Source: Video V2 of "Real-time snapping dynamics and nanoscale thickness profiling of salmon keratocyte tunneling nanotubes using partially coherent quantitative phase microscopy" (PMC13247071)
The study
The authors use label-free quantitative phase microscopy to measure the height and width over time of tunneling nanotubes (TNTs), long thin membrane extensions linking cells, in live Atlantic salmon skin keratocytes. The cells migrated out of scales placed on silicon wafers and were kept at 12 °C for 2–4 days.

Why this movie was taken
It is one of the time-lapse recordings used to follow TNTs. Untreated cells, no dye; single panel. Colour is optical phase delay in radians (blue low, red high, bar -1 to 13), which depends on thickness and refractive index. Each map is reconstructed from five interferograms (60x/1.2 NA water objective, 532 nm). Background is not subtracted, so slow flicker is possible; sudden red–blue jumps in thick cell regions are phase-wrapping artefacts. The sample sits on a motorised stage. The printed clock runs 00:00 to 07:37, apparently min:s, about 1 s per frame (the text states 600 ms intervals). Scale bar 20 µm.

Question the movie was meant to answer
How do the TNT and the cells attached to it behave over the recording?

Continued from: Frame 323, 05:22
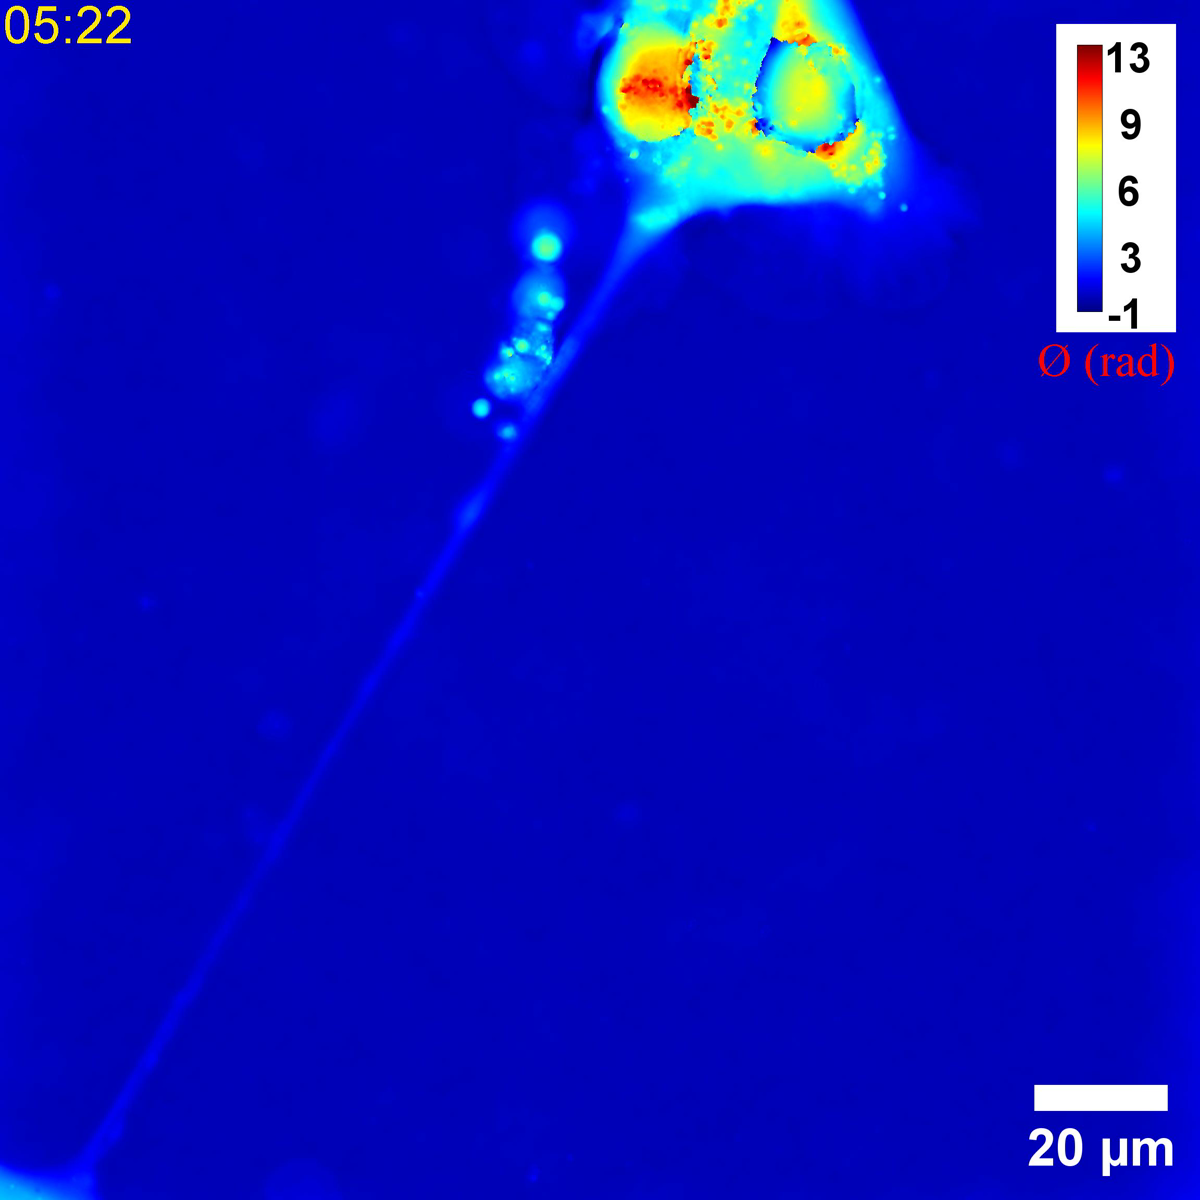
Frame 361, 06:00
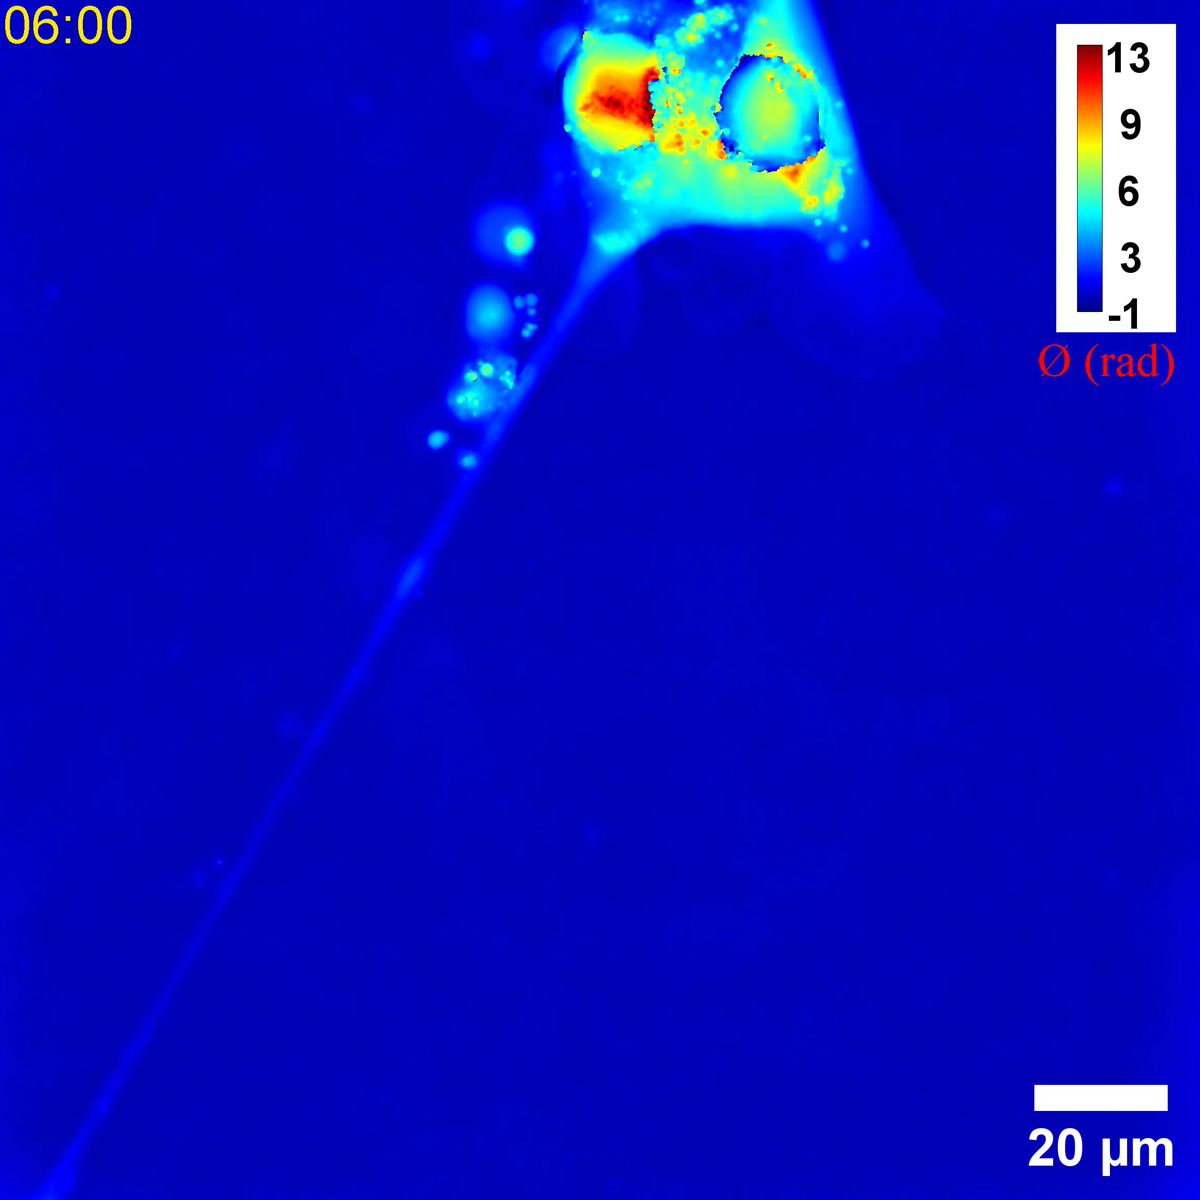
The main swelling keeps travelling along the intact, straight tube toward the near cells, ending about 8 µm farther from the far foot, or roughly 0.2 µm/s. A thickening ahead of it moves only about 2 µm from the foot, so the swelling gains some 6 µm on it; independent movement of a membrane bead or cargo remains the better reading. Thickenings farther along, toward the near cells, move 4–5 µm from the foot, so the tube also stretches, most clearly some 75–85 µm from the foot. Most of the granular body now stays with the foot, and the swelling pulls some 7 µm farther ahead of it, so whatever moved both earlier no longer acts on them equally. The near root is leaving the field, so uptake there cannot be judged.

The body is also coming apart: late in the interval, several small granules separate sideways from a rounded vesicle, which suggests weakly adhering vesicles or fragments.

The far cells' thin sheet becomes clearer again, with a broad rounded lobe reaching beyond the corner away from the tube and scallops along the margin. The lobe extends about 7 µm farther relative to the foot, into the gap toward the near cells, which suggests actin-driven spreading, while the foot and thick domes hold nearly the same spacing.

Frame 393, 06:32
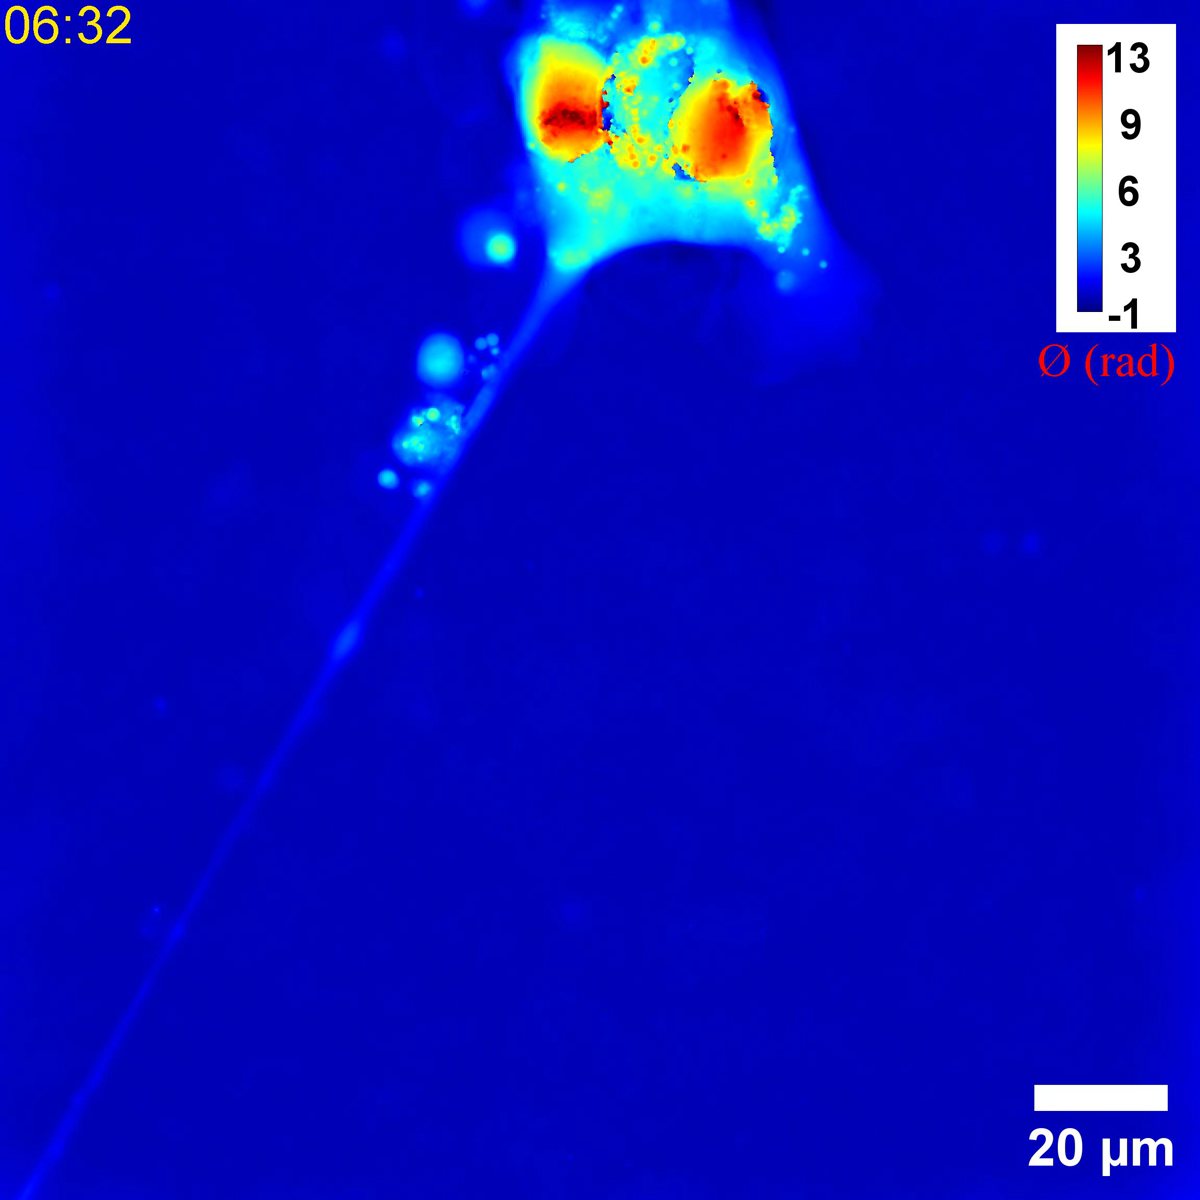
The far cells are probably backing away while their tether stays intact and straight, and the swelling keeps moving along it. In the field, the foot and thick domes move only 6–7 µm while thickenings in the near half of the tube move about 9 µm, so these recede from the foot by 3–4 µm. Free specks in the surroundings shift about as far as the near half, which fits the far cells lagging behind the shared drift. The lengthening lies mainly 75–90 µm from the foot; nearer the foot the tube marks hardly change.

The swelling moves about 7 µm from the foot and gains some 6 µm on the mark ahead, more than stretching of the tube explains, so a travelling bead or cargo still fits. The granular body, which last stayed with the foot, slides about 3–4 µm away from it. Local sample motion remains possible, and the near root is out of view.

The far cells' margin arches more deeply between the foot and the opposite corner, as expected if these anchored points hold while the cell bodies pull back. The rounded lobe loses its clear rim and reaches slightly less far, suggesting retraction or ruffling, though focus may contribute. The dome's phase jump is wrapping, not swelling.

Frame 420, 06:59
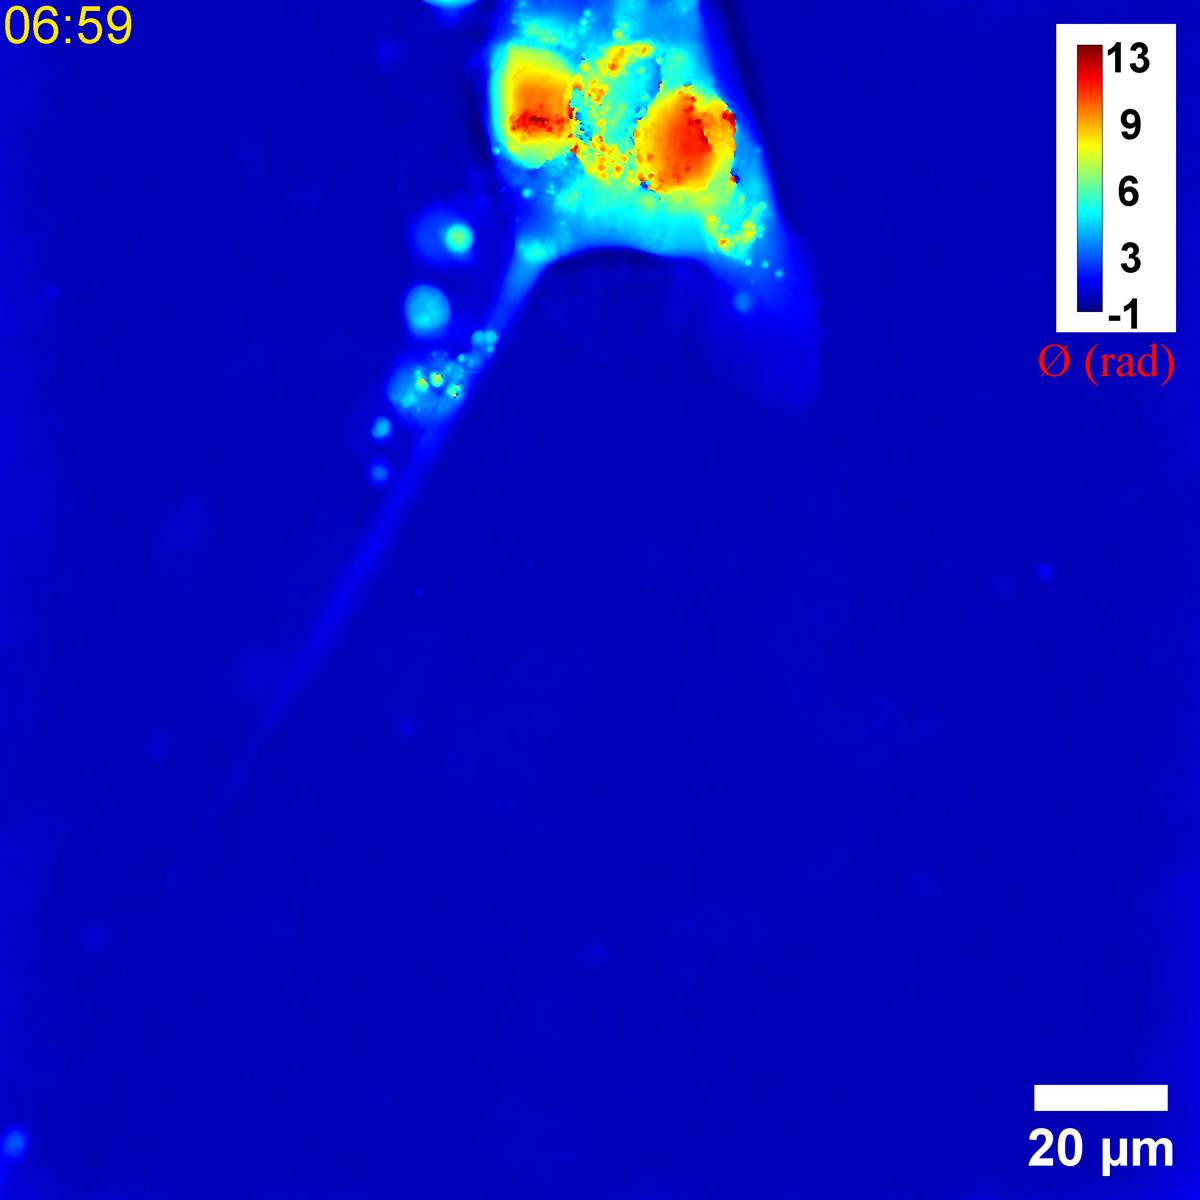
The tube breaks here, and its near part recoils far more than its far part. The swelling first speeds up, from about 65 to 80 µm from the far foot by 06:49, reaching over 1 µm/s. From 06:50 it and every thickening between it and the near side leap together toward the near cells at 6–14 µm/s, slowing to about 3 µm/s as the swelling leaves the field as a round spot around 07:00. Motors typically move cargo at 1–2 µm/s, and a whole length of tube moving at once points to release of stored tension. Behind it an empty gap opens from around 06:56, so the break lies between swelling and far foot, probably near the stretch that was lengthening.

The granular body is dragged about 4 µm after the recoiling part until 06:52, then snaps back some 15 µm toward the foot; a thin strand may have joined the halves until then. The far part itself shifts only 3–4 µm and fades out some 85–100 µm from the foot, though an extremely thin or defocused link cannot be excluded. Stretching over the preceding minutes probably contributed: HEK-cell tubes tend to break when their cells part faster than 0.5 µm/min [PMC9551289].

The foot keeps its cone and the margin stays concave, so the cell edge has not yet relaxed. The lobe at the opposite corner becomes a narrower tongue.

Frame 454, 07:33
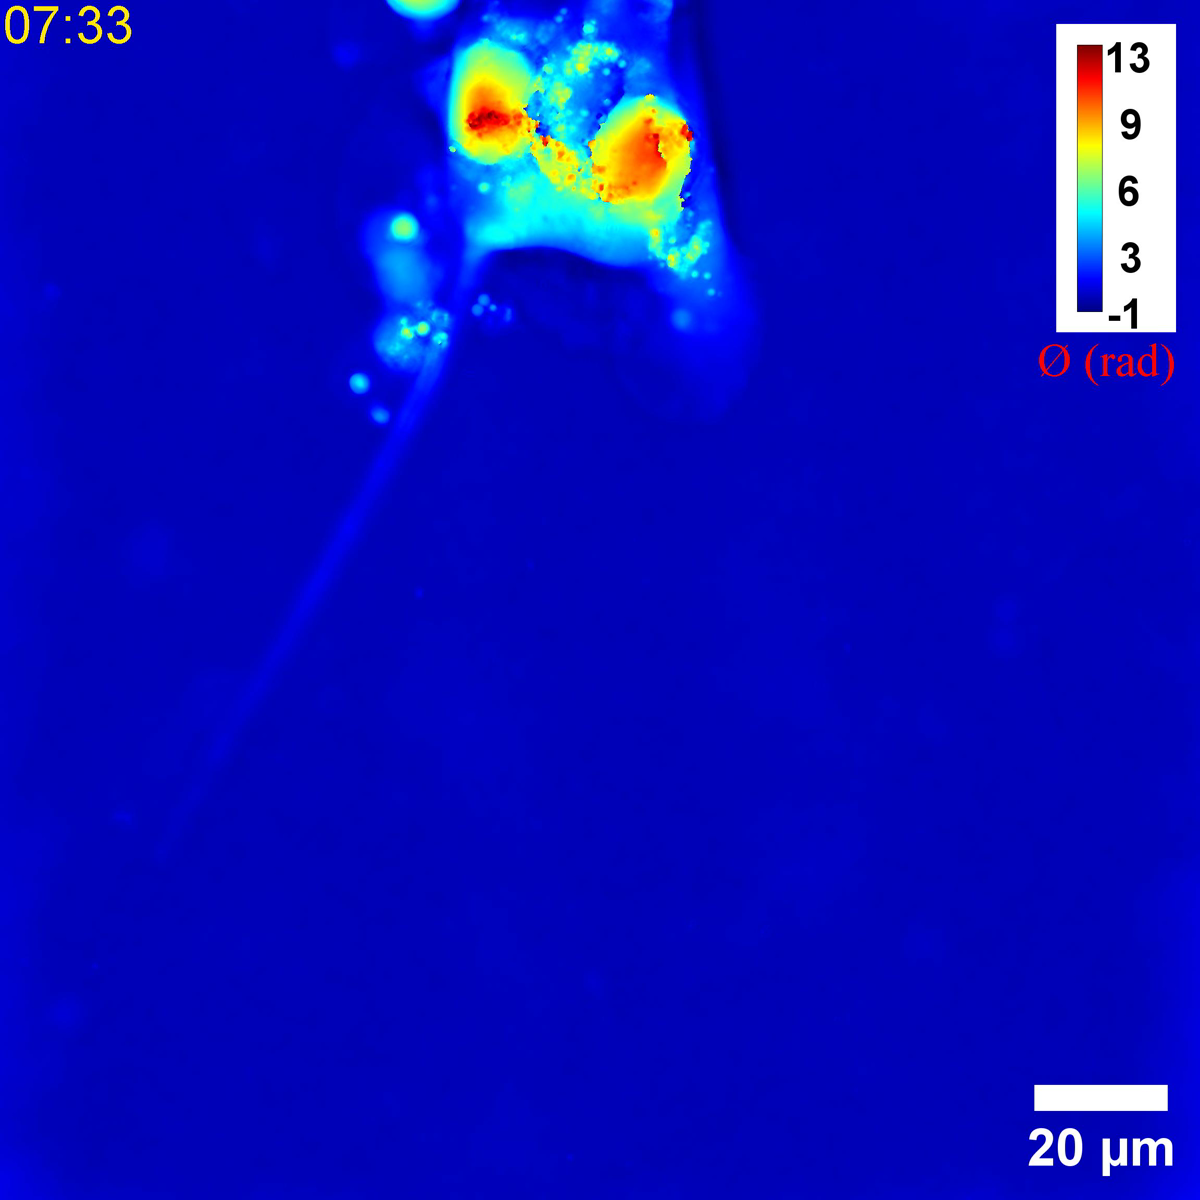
The far cells' edge begins to relax, as expected if rupture has released its load. The cone at the foot shortens and thins, and the concave margin beside it flattens, so cytoplasm has probably settled back into the cell. This updates my last note, where the edge had not yet relaxed.

The remaining tube does not retract further: it still fades out about 100 µm from the foot, now curving gently. Once unloaded, a bare membrane tether would probably shrink or buckle, so an actin or microtubule core, or attachment to the silicon, may hold it out. A very thin surviving link also remains possible.

The granular body slides another 9 µm or so toward the foot, far more slowly than its snap, while a small granule group leaves the tube sideways, confirming weak adhesion. This could be slow retrograde flow or passive drift along the tube; no granule visibly enters the cell. The thin lamella at the opposite corner persists, with a faint rounded extension.

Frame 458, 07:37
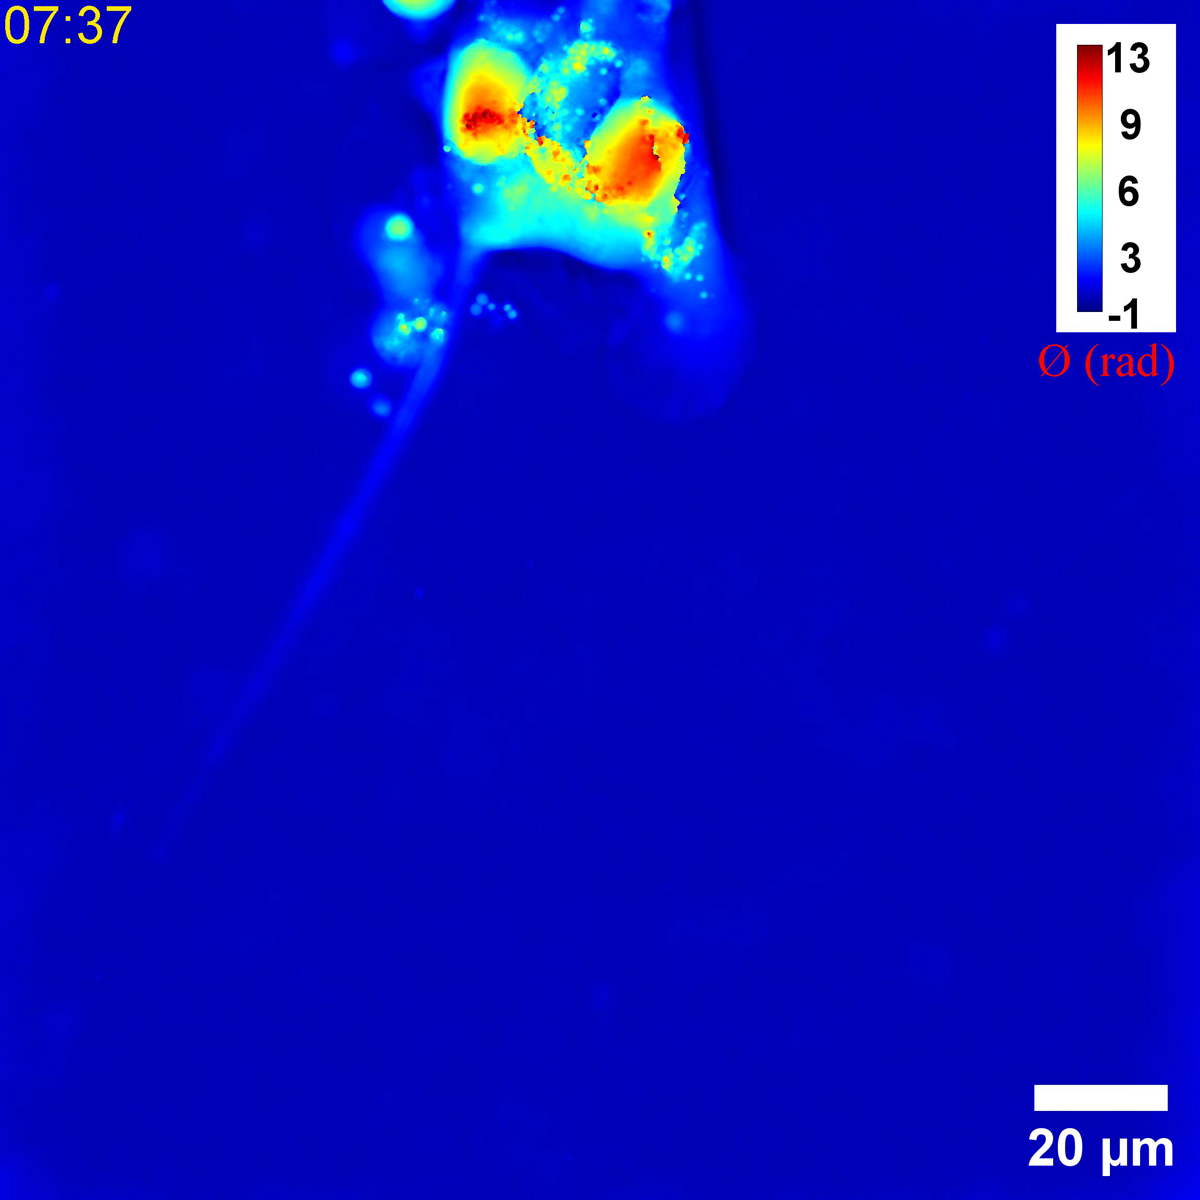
The torn connection stays in its post-recoil state during these last 4 seconds. The remaining tube is still gently curved and fades out about 100 µm from the foot, and the far cells' cone and flattened margin keep their shape. Most of the relaxation therefore seems to be over, and something stiff or adhesive probably still holds the tube out, though its faint end leaves a very thin link possible.

The granular body stops sliding and stays just outside the foot, with no granule seen entering the cell. This gives no support for steady retrograde transport and slightly favours passive drift earlier. The small granule group that left the tube spreads into a looser chain about 1–2 µm farther away, as weakly attached vesicles or fragments would.

At the opposite corner, the thin lamella shows a more complete rounded rim and may be broadening toward the tube side. Actin-driven spreading is plausible, but the change is so faint that focus could explain it.

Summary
Salmon keratocytes at the two ends hold a long, nearly straight tunneling nanotube, probably under tension. At 00:00 its near root forks between two neighbours; by 03:23 its far foot is seen entering a cell mass with two thick domes. Both ends drift across the field, probably mainly from stage or sample movement. Faint thickenings show that the tube is slowly drawn toward the near cells: between the main swelling and a thickening about 80 µm away it lengthens by some 13 µm by 04:12. Around 02:25 the near cluster extends a thin lamella toward the far partner's side. From about 02:25 to 04:12 the end-to-end span falls by roughly 9 µm without slack, nearly all of it next to the near root. From about 04:20 the main swelling slides along the tube past its other marks, moving from about 40 to 58 µm from the far foot by 06:00. It speeds up before 06:50, when the tube breaks: the swelling and the whole near part recoil at 6–14 µm/s, while the granular body is dragged a little, then snaps back toward the foot. By 07:33 the far margin has relaxed, but about 100 µm of tube stays extended, gently curved.

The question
The movie answers this partly. The tube behaves as a tensioned, adjustable tether. It stays straight as its ends approach, apparently because the near root takes tube in while the tube behind it stretches. A swelling then travels along it independently, and it breaks between 06:50 and 06:56, on the far side of that swelling. The attached cells remodel: the near cluster spreads into the gap, while the far margin is drawn out, then relaxes (07:33–07:37). The near root leaves view after about 06:00, so its response to the break is unseen, and a very thin remaining link cannot be excluded. Phase shows neither open ends nor cargo identity, and tension is inferred, not measured.

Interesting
1. The swelling slides at roughly 0.1–0.2 µm/s for over two minutes, reaching a mark ahead of it while neighbouring marks keep their distance from the foot. That it moves relative to the tube is fairly certain; whether it is a membrane bead, internal cargo or an attached vesicle is not. Membrane and organelle dyes, with actin or microtubule drugs, would separate these.

2. Recoil is very unequal: the near part leaves the field, while the far part shifts only 3–4 µm and persists at about 100 µm. An actin or microtubule core, or adhesion to the silicon, could hold it out. Confidence is moderate, because a faint link may survive. Laser-cutting labelled tubes, with axial imaging and cytoskeletal drugs, would test this.

3. The lamella of the near cells (around 02:25) and the lobe of the far cells (by 06:00) both extend into the gap between the two groups, roughly along the tube's line. Each group may be spreading toward the other, or simply into free space. This is tentative, with two examples and possible focus effects. Comparing protrusion direction in tethered and cut pairs would test it.

